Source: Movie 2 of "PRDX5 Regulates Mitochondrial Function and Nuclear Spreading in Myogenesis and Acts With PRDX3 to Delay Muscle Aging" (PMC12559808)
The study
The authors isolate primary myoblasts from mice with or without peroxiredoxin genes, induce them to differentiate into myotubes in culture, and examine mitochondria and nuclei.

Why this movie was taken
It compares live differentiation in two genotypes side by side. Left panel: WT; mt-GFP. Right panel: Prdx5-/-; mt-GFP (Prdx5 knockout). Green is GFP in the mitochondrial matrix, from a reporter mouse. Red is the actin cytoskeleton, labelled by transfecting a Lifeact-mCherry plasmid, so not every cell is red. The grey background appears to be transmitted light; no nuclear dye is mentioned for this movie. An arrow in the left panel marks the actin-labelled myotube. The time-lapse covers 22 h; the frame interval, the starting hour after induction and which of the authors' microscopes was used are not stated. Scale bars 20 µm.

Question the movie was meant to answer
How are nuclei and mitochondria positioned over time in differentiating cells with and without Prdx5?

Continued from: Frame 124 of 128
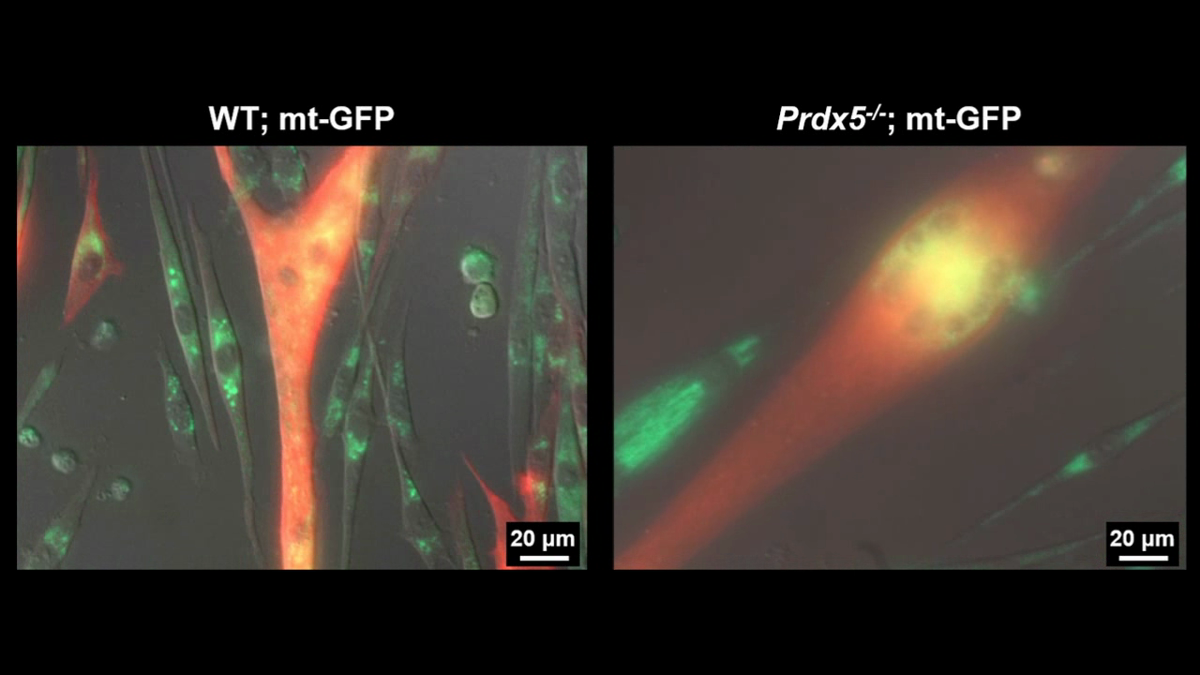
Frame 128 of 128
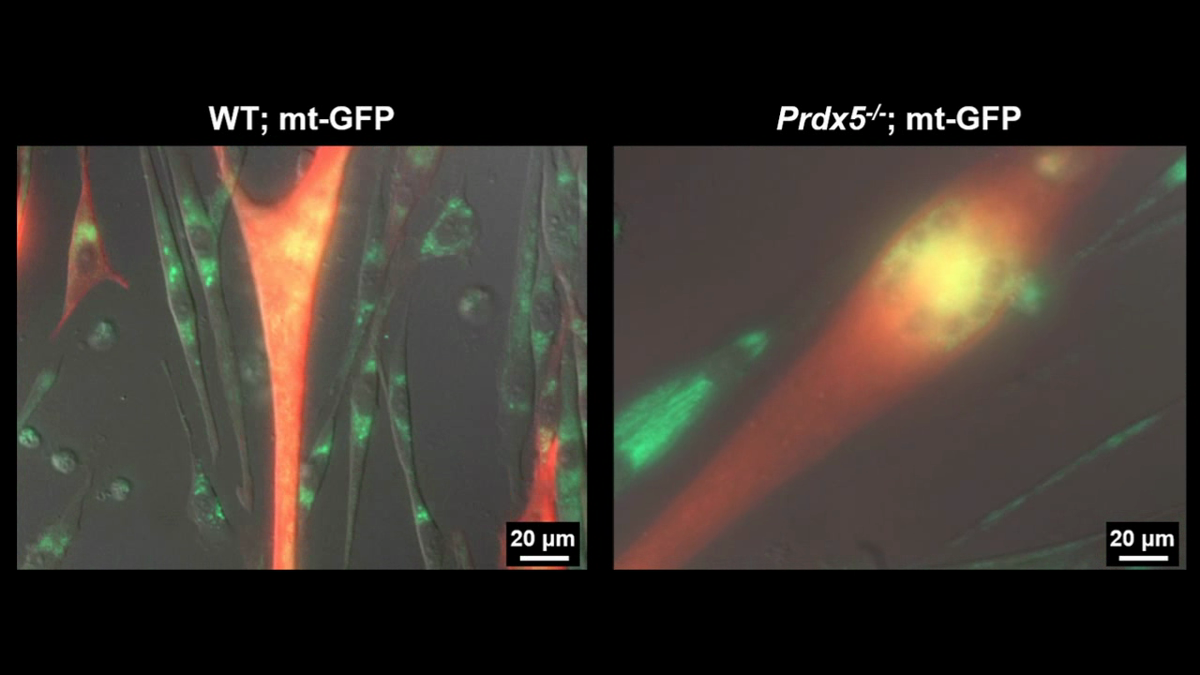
The WT myotube keeps narrowing and pulling its flank arm into line with the trunk, whose lower part thins from about 13 to 10 µm, as tension along the tube would cause. A GFP-rich mass, probably mitochondria from the arm's base, now extends into the fork. The two fork nuclei are no longer distinguishable. They may have travelled down the trunk, or the thicker, brighter cytoplasm may hide them, so final spacing cannot be judged.

Of the rounded WT pair, probably one cell has respread with perinuclear mitochondria, arguing against death for that cell. The other stays round with little GFP, possibly dying, which makes division less likely.

The Prdx5-/- nuclei remain ringed around their GFP-dense core. In a nearby knockout cell, mitochondria lie in parallel threads, so Prdx5 loss does not prevent longitudinal alignment everywhere. The movie thus shows fusion and nuclear gathering without PRDX5, but lasting clustering instead of the repeated redistribution in WT, in one followed myotube per genotype.

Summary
Myoblasts fuse into myotubes. In other work, motors then gather, move and space nuclei, using microtubules nucleated at the nuclear envelope (PMC5640514). Times assume even sampling over 22 h from an unstated stage; the first images are held, then about an hour is skipped.

By about 2 h the Prdx5-/- myotube had probably fused with a neighbour. By 6 h one inherited nucleus had joined a rosette of nuclei around a dense, presumably mitochondrial core. The rosette moved about 90 µm down the shaft by 10 h, then about 40 µm back by 18 h, without opening. From about 9 h three further nuclei travelled up the shaft and reached it at about 14–16 h. It persisted to 22 h.

A thin WT tube gathered three nuclei into a row by about 3 h. The actin-labelled WT myotube entered view at about 6 h, advancing along it by protrusion and recoil. Its nuclei followed clustered, with mitochondria densest behind (11.4 h). It probably fused with that slender tube by 12.5 h. Nuclei and mitochondria then spread (13.5–15 h), bunched and were redistributed (17–21 h), probably through motors plus cytoplasmic flow. At 22 h the tube was narrow and its nuclei were unclear.

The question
Partly. In WT, nuclei grouped first, then formed a changing, uneven row, while mitochondria extended through the trunk, including its nucleus-poor stretches (frames 20, 67, 79, 88, 98, 124). In Prdx5-/-, nuclei could move and gather (28, 35, 67, 88), but the main group travelled as one unit and stayed ringed around concentrated mitochondria (42, 67, 98, 128). The persistent difference is therefore redistribution versus clustering, not mobility versus immobility.

The movie cannot establish that Prdx5 loss causes this. It follows one knockout tube and chiefly one WT tube, perhaps at different stages; the WT images jump, no nuclear dye is mentioned, and the bulge's thickness and blur inflate its GFP. Final WT spacing is unresolved (128). A second knockout myotube, in the study's companion super-resolution movie with a nuclear dye, also keeps its nuclei clustered for 340 min.

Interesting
The knockout rosette has a GFP-dense centre and keeps collecting nuclei. Its nuclei may face a shared microtubule-organizing region, with inward dynein transport outweighing kinesin-driven spreading. In simulations, shifting nucleation from the nuclear envelope to cytoplasmic sites clusters nuclei, more so without envelope Kif5b (PMC5640514). The arrangement is fairly certain; the mechanism is a guess. Stain pericentrin, PCM1 and microtubules, track EB3, and restore PRDX5 or inhibit each motor.

GFP-rich foci leave the knockout rosette repeatedly. One detached near frame 65 and moved out of view by about 89; another detached near 90 and stopped by about 112. Some mitochondria may thus be transported without visible nuclei. Departure is clear; what the foci contain is less so, since small nuclei could be hidden and shared flow may help carry them. Photoactivate core mitochondria with a nuclear marker present, using confocal imaging.

The WT tube held and probed a neighbour for hours before probable fusion (42–73), suggesting that adhesion alone is insufficient and a later step licenses membrane opening. Confidence is moderate, because the opening fell between images. Use two cytoplasmic dyes with faster imaging, add tagged myomaker and myomerger, and inhibit Arp2/3 after contact.

